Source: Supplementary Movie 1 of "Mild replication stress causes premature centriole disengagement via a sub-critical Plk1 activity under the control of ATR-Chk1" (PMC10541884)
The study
The authors use untransformed human hTERT-RPE1 cells to ask how mild DNA replication stress, caused by a low dose (400 nM) of the DNA polymerase inhibitor Aphidicolin, affects the centrosome cycle and the mitotic spindle, and which cell-cycle and DNA damage kinases are involved.

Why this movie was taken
It is the DMSO (solvent only) control for a live-imaging set in which other cells received Aphidicolin, Wee1 kinase inhibitors, or both. The cells stably express EB3-GFP (mitotic spindle marker, green) and H2B-mCherry (DNA marker, red). It is a single merged panel, filmed at 37 °C with a 60x oil objective. Z-slices were recorded 2 µm apart; whether the frames are projections is not stated. One frame was taken every 3 min; the printed clock (read as hours:minutes) runs from 00:00 to 01:27. Playback is 5 frames per second. Scale bar 5 µm.

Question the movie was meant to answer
In a cell given only DMSO, what do the spindle and the DNA look like over the filmed period, and how many spindle poles can be seen at each time?

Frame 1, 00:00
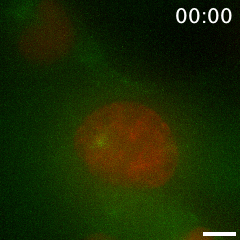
This RPE1 cell is still in interphase or at the very start of prophase, probably late G2, with its genome enclosed in one nucleus. H2B-mCherry, built into nucleosomes, fills a smooth-edged oval about 15 µm long with only a few denser patches, so chromatin is at most beginning to condense and the nuclear envelope is probably intact.

EB3 binds the growing plus ends of microtubules, so EB3-GFP concentrates where many microtubules start growing. Here it gathers in one small aster lying over or under the nucleus, marking an active centrosome, while the rest is diffuse in the cytoplasm. A fainter haze at the opposite nuclear edge could be a second centrosome out of focus; if so, the duplicated pair has already begun to separate. I would count one clear pole and one possible.

Normally a cell copies its centrosome once, alongside its DNA. At mitotic entry Cdk1 and Plk1 drive the two centrosomes to mature and, with the motor Eg5, to move apart, so that they organise a bipolar spindle. Each pole normally holds a pair of centrioles; if these disengage too early, extra poles can form. The study asks whether mild replication stress disturbs this cycle. This solvent-only cell supplies the baseline.

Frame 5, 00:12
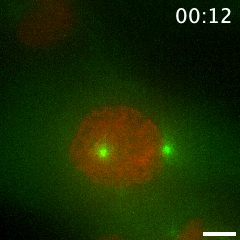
The cell is now in prophase, probably close to nuclear envelope breakdown, and its two centrosomes are maturing into spindle poles. The haze at the nuclear edge has proved to be a second centrosome, distinct by 00:03 and the brighter of the two by 00:06, so the pair had already separated before filming or nearly so. The second EB3-GFP aster strengthens steadily from 00:03, whereas the first dims until 00:06 and then catches up, doubling between 00:09 and 00:12, when the two match. Their opposite changes up to 00:06 show that focus affects each one, but their combined signal rises about sixfold, implying more microtubule plus ends growing from both. Plk1-driven recruitment of pericentriolar material and γ-tubulin is the likely cause.

H2B-mCherry has become finely granular with a ragged rim, as expected when condensing chromosomes press against the envelope. The chromatin still fills an oval, now slightly smaller and rounder, so breakdown cannot be confirmed. The asters end about 10 µm apart in the image, closer than the 13 µm at 00:06; cell rounding or tilting of their axis probably explains this better than failed separation. I count two poles.

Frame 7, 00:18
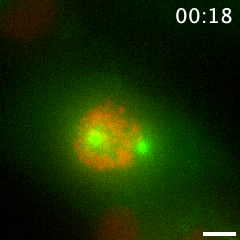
The nuclear envelope has very probably broken down, most likely between 00:12 and 00:15, and the cell is now in prometaphase. By 00:15 EB3-GFP has risen across the nuclear area, as expected when cytoplasmic protein leaks in, although light from the rounding cell could add to it. By 00:18 the H2B-mCherry mass has lost its oval outline: clumps and short arms jut out, with chromatin-poor gaps between them, so condensed chromosomes are no longer held by an envelope.

The chromosomes have also drawn together, from about 14 to 10 µm across. Microtubules pulling on captured kinetochores could do this, as could the actomyosin contraction around chromosomes reported in other human cells; neither is resolved here. Both EB3 foci broaden and brighten, consistent with a burst of microtubule growth at the poles, though defocus may blur them. They now lie about 7 µm apart, probably because the young spindle is tilted, with one pole over or under the chromosomes. I still count two poles.

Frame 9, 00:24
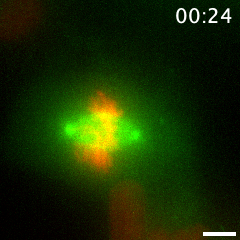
The cell has built a bipolar spindle and is gathering its chromosomes at the equator, so it is in late prometaphase. At 00:21 EB3-GFP already extends between the poles while H2B-mCherry forms a loose rosette around it, arms pointing outward. Chromokinesins pushing arms away from dense microtubules could produce this, as known from other human cells. By 00:24 the chromosomes form a band about 12 µm long across the spindle, and EB3 fills both half-spindles, showing microtubule growth throughout its body.

Pole spacing rises from about 7.5 to 10.5 µm, mostly after 00:21. As the band appears nearly edge-on at the same time, the spindle has probably swung into the imaging plane, supporting the earlier tilt reading, though Eg5 sliding may also lengthen it.

Congression is incomplete on one side. A chromosome that lay apart beside one pole at 00:21 is replaced at 00:24 by a thin chromatin strand running from the band almost to that same pole, within about 1 µm. It is probably the same chromosome, now linked to the rest but not yet brought inward. I count two focused poles.

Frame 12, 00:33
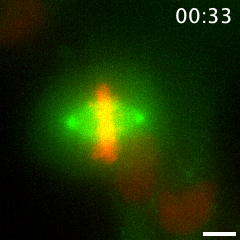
The cell completes congression and reaches metaphase, with its chromosomes aligned midway between two poles. H2B-mCherry narrows from a ragged band with chromatin trailing toward one pole at 00:24 to a compact plate about 3 µm thick and 12 µm long. Most of the gain comes by 00:27, the last obvious straggler joins by 00:30, and the small bumps left are probably arms. Kinetochore motors such as CENP-E, microtubule attachment from both poles and chromokinesins are the likely drivers.

The poles stay about 10 µm apart, so outward and inward spindle forces appear balanced while EB3-GFP shows that microtubules keep growing in both half-spindles. The spindle axis turns by only about 10°, perhaps through cortical dynein pulling on astral microtubules.

Sister chromatids have not separated by 00:33. The spindle checkpoint may still be active, or may just have been satisfied with APC/C-driven cyclin B and securin destruction under way; neither marker reports this. I count two focused poles.

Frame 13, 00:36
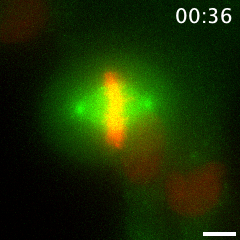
The cell holds metaphase for another three minutes, with sister chromatids still together and the spindle in steady state. H2B-mCherry remains one plate midway between the poles, about 11.5 µm long. Its edges are slightly straighter, and the bumps that splayed from one end at 00:33 are mostly gone, so the last chromosomes or arms have probably settled into line, though a small tilt of the plate could look similar.

The poles stay about 10 µm apart and the spindle axis does not turn. Since microtubules in human metaphase spindles constantly turn over and flux poleward, this constant length probably reflects balanced growth, loss and motor forces rather than inactivity. Both EB3-GFP pole foci look a little dimmer, which a focus change could explain; neighbouring nuclei shift along with the cell, so its displacement is not spindle movement.

About 21–24 minutes have passed since the likely envelope breakdown, an ordinary prometaphase-metaphase duration for RPE1 cells, with no sign of a prolonged arrest. I count two focused poles.

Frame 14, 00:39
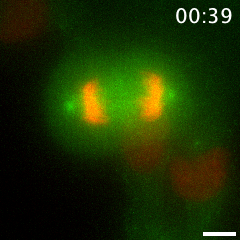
The cell has entered anaphase, with its sister chromatids now split into two sets moving to opposite poles. The checkpoint must have been satisfied before this, probably letting APC/C destroy securin and cyclin B so that separase could cut cohesin. Onset falls between 00:36 and 00:39, about 21–27 minutes after the likely envelope breakdown.

Two movements contribute. Each H2B-mCherry set sits roughly 2 µm closer to its pole (anaphase A, kinetochore microtubules shortening), while the poles move from about 10 to 15 µm apart (anaphase B, probably midzone sliding and cortical dynein pulling). Together they place the sets about 9 µm apart within three minutes. Arms trail toward the midzone, as expected when kinetochores lead; no lagging chromosome or bridge is evident.

The whole spindle gives up EB3-GFP at this step: signal falls by at least a fifth at the poles and a third between them, while the cell's total barely changes. EB3 has therefore probably moved from microtubules into the cytoplasm, as growing ends thin out over a longer spindle or bind EB3 less when Cdk1 activity drops. What remains spreads almost evenly from pole to pole, consistent with microtubules still growing between the sets. I count two poles, each a single focus, though centriole disengagement would not be resolved here.

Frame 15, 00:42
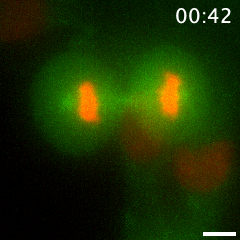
The cell has moved into late anaphase and started cytokinesis. EB3-GFP, which filled a broad region between the sister sets at 00:39, now spreads through two rounded halves joined by a narrow strand, so a furrow has cut in from both sides within three minutes. RhoA, activated at the equator by centralspindlin and Ect2, probably drives the actomyosin ring. The strand probably contains central spindle microtubules being bundled as the furrow closes around them.

The chromatid sets move from about 9 to 12 µm apart, while the poles go from about 15 to 18 µm. Pole-to-chromatin distance hardly changes, so spindle elongation (anaphase B) now does most of the work. H2B-mCherry arms have drawn into compact, smoother-edged bars, consistent with late-anaphase compaction, and no bridge or lagging chromosome is evident.

Both EB3 pole foci are fainter and more diffuse, perhaps because centrosomes are shedding pericentriolar material, though defocus could contribute. I count two poles, one of them faint.

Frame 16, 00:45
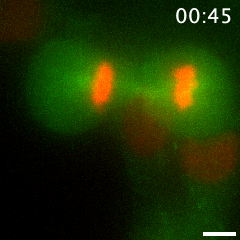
The cell is passing from late anaphase toward telophase, and its spindle has stopped elongating. The chromatid sets stay about 12 µm apart, yet the EB3-GFP pole foci draw back from about 18 to 16 µm. A tilt of the axis would shorten both distances, so the centrosomes have probably moved in toward their chromatin, now about 1–2.5 µm from each set's centre. Weaker astral pulling may allow this; centrioles of other human epithelial cells also leave the cell pole and become mobile during cytokinesis (PMC2893098). Midzone sliding has probably slowed as antiparallel microtubules become crosslinked, by PRC1 and KIF4A in other human cells. An EB3 strand about 10 µm long still joins the sets and narrows at the furrow, so microtubules probably keep growing in the central spindle.

The two cytoplasmic lobes shift outward, making the cell perhaps 3 µm longer, probably through relaxation of the polar cortex or early respreading. The chromatin does not follow, leaving one set closer to the furrow side of its daughter. That set also turns by roughly 20°, as the daughters reorient.

Further ingression is not clear: one cleft looks less sharp, which focus could explain. H2B-mCherry bars stay compact, without bridges or decondensation. I count two poles, both diffuse.

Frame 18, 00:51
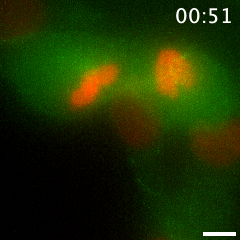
The daughters have entered telophase: they are respreading and probably beginning to rebuild interphase nuclei. The chromatid sets stay about 12 µm apart, so spindle elongation has ended, yet the one that had begun turning swings a further 40° or so. Cortical traction from the spreading daughters, or centrosomes moving relative to the chromatin, could cause this. Each cytoplasmic half flattens and extends, mostly after 00:48.

In the other daughter, H2B-mCherry broadens from about 4 to 6 µm and dims, consistent with early decondensation as phosphatases reverse Cdk1 phosphorylation. A disc tilting face-on would look similar, and its pole-side notch suggests tilt contributes. Nuclear envelope reassembly is likely but unlabelled.

An EB3-GFP strand about 10 µm long keeps running between the sets through the narrow waist. It carries a bright spot at 00:48, perhaps compacted midzone, that has gone by 00:51, when the strand itself is still there. It probably marks central spindle microtubules gathered in a forming intercellular bridge; no discrete midbody or abscission is visible. I count two poles, one EB3 concentration beside each chromatid set: a diffuse glow over the turning set, and a focus drawn out along the other, as expected when mitotic microtubule nucleation falls.

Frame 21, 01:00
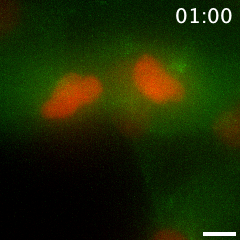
Both daughters are well into telophase, probably expanding and reshaping their nuclei as they return to interphase. The clearest evidence is the set that was still a narrow bar at 00:51: its H2B-mCherry gradually thickens from about 4 to 5.5 µm and dims, while staying lobed. Decondensation and nuclear import through a resealed envelope are likely, though tilt or defocus may contribute and neither marker reports the envelope.

The other nucleus becomes a smoother oval as its notch fills. It also narrows from about 6 to 5 µm after 00:54, so tilt probably explains part of its earlier broadening.

Beside this nucleus, on the side away from its sister, the EB3-GFP concentration of 00:51 gathers into a compact aster and persists, marking a centrosome still organising microtubules. A weaker glow stays at the edge of the lobed nucleus. Cytoplasmic signal spreads and fades as the daughters flatten. The nuclei remain about 12–13 µm apart, and the EB3 strand between them becomes fainter and broader without disappearing, so central spindle microtubules probably still link the daughters; no midbody is resolved. I count two former poles, one clear and one weak.

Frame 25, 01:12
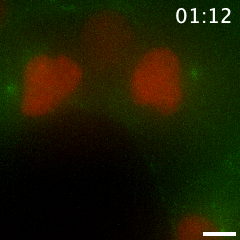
The daughters are re-entering interphase, probably early G1: their nuclei are swelling as chromatin decondenses and, very likely, proteins are imported through rebuilt envelopes. The lobed nucleus widens from about 5.5 to 8 µm with its cleft kept, and its sister reaches a similar width; both projected areas grow by about 60% since 01:00. H2B-mCherry dims, but its total per nucleus stays nearly constant, so the dimming reflects chromatin spreading rather than bleaching, although flattening may add to the area. The two nuclei carry equal H2B totals within about 4%, as expected of an even division of the genome.

The nuclei move from about 13 to 16 µm apart. This is probably daughters crawling apart as they respread, since the spindle has gone. The EB3-GFP strand between them persists: a compact patch at 01:03, then a thin streak along the cell edge. It probably descends from the central spindle, in a bridge not yet cut, but microtubules along the margin could look similar. A missing bright midbody is weak evidence, since in rat cells the related EB1 is absent from part of the midbody (PMC3841192).

An EB3 focus sharpens at the lobed nucleus's edge by 01:03, then clears it by 01:12. Each daughter thus has one centrosome facing away from its sister, about 2 µm from its nucleus. I count two former poles, one each. The faint, defocused H2B body nearby is nucleus-sized, so probably a neighbour's rather than a micronucleus.

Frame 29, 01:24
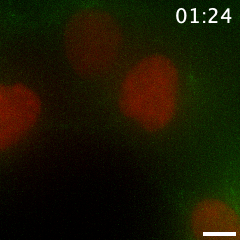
The daughters keep crawling apart as early G1 cells, and their nuclei are still expanding. The gap between the nuclei widens from about 7.5 to 12 µm, with the largest step after 01:21. Most of this is the lobed daughter migrating until its nucleus is partly out of view. Neighbouring nuclei move in different directions, so stage drift alone cannot explain it. The sister nucleus grows from about 7.5 × 10 to 8.5 × 11.5 µm and its indentation becomes shallower, as expected with continued import and decondensation. Its total H2B-mCherry stays constant, so it is spreading the same chromatin, though flattening of the cell could contribute. Growth is fastest until 01:18 and then slows.

The EB3-GFP strand between the daughters persists as a thin thread along the cell edge, clearest at 01:18–01:21 and barely visible by 01:24. Its continuity with the earlier strand favours microtubules in a stretching intercellular bridge. Bridge microtubules are cleared locally before the final cut (PMC9730121), so abscission may be unfinished, but microtubules along a cell margin could look similar.

The sister's centrosomal focus weakens, through reduced nucleation or defocus. I count one faint former pole; the other reached the edge of the field by 01:15 and has left it. The faint H2B body now shows a smooth, full-sized nuclear outline, supporting a neighbour's nucleus.

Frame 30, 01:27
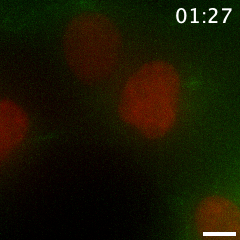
The daughters go on separating as early G1 cells, and each still appears to have a single nucleus. The lobed daughter does most of the moving: its nucleus shifts about 3 µm, mostly out of view, and the gap between nuclei widens from about 12 to 14 µm. The sister nucleus grows by only about 5% or less in area, in line with the slower expansion since 01:18.

The sister's EB3-GFP focus is clearer again, about 2 µm from its nucleus on the side away from the lobed daughter. The weakening at 01:24 was therefore probably defocus, not lasting loss of microtubule nucleation. I count one former pole; the other remains out of view.

The EB3 thread sharpens into a streak about 4 µm long beside the lobed daughter and has moved with it. It could be that daughter's end of an intercellular bridge, or microtubules in its trailing edge. It does not visibly reach the sister, so abscission remains unresolved.

Across this DMSO control, the cell built one bipolar spindle with never more than two visible poles, and segregated its chromosomes without an evident bridge or laggard.

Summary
This RPE1 cell divided its genome by using two centrosomes to organise one bipolar microtubule spindle. From 00:00 to 00:12 H2B-mCherry chromatin condensed while EB3-GFP asters brightened, as microtubule growth from the maturing centrosomes increased. The nuclear envelope probably broke down between 00:12 and 00:15. A young, probably tilted spindle captured the chromosomes and swung into the imaging plane by 00:24, and congression gave a metaphase plate by 00:33, held at 00:36.

Sister chromatids separated between 00:36 and 00:39, which implies that the checkpoint had been satisfied, though neither marker reports it. EB3 left the spindle at the same step without a fall in the cell's total. Chromatids moved poleward while the poles moved from about 10 to 15 µm apart, then 18 µm by 00:42, as a furrow cut in. By 00:45 elongation had ended and the pole foci had drawn back to about 16 µm. From 00:51 the daughters respread and their nuclei swelled, probably through decondensation and import. From 01:03 onward each held a nearly constant H2B total, equal between the two within about 4% while both were fully in view. From 01:00 to 01:27 they moved apart as probable early G1 cells; an EB3 strand lay between them from anaphase onward, and abscission was not seen.

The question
The movie answers clearly for mitosis and partly for the start and end. At 00:00 I count one clear pole and one possible; from 00:03, two. The cell has two focused poles in a bipolar spindle from 00:24 to 00:39, with the DNA aligned by 00:33 and split into two sets at 00:39, without an evident bridge or laggard. Two poles remain at 00:42–00:51, but faint or diffuse. At 01:00 one former pole is clear and one weak; by 01:12 each daughter has one. At 01:24–01:27 one is visible, the other out of view. Never more than two are seen. Centriole number, out-of-focus poles and population variability are not resolved.

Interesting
1. The daughters' nuclei reform differently: one stays a narrow, lobed bar until about 01:00 while its sister is already a smoother oval, yet by 01:12 they match in area and H2B total. Uneven envelope sealing, or pressure from microtubules or the cortex, could shape them. The difference is fairly certain, though tilt contributes; its cause is a guess. Test with a lamin or LAP2β marker in 3D over many divisions.

2. Each centrosome settles on the side of its nucleus away from the sister, and the lobed daughter later migrates away. Inherited spindle polarity may set early G1 migration direction. The position is clear at 01:12; the link is speculative, and one centrosome later leaves the field. Test by tracking centrosomes and migration in wider fields, with dynein or LINC-complex disruption.

3. The EB3 strand between the sister sets never fully disappears: it narrows at the furrow, shrinks to a patch at 01:03, and becomes a thread along the cell edge that stays with the lobed daughter at 01:27. This continuity favours a stretching intercellular bridge whose microtubules still grow over 45 minutes after furrowing. Its persistence is fairly certain, its identity is not, because marginal microtubules could replace it. Test with CEP55 and ESCRT-III markers, longer filming and tubulin labelling.

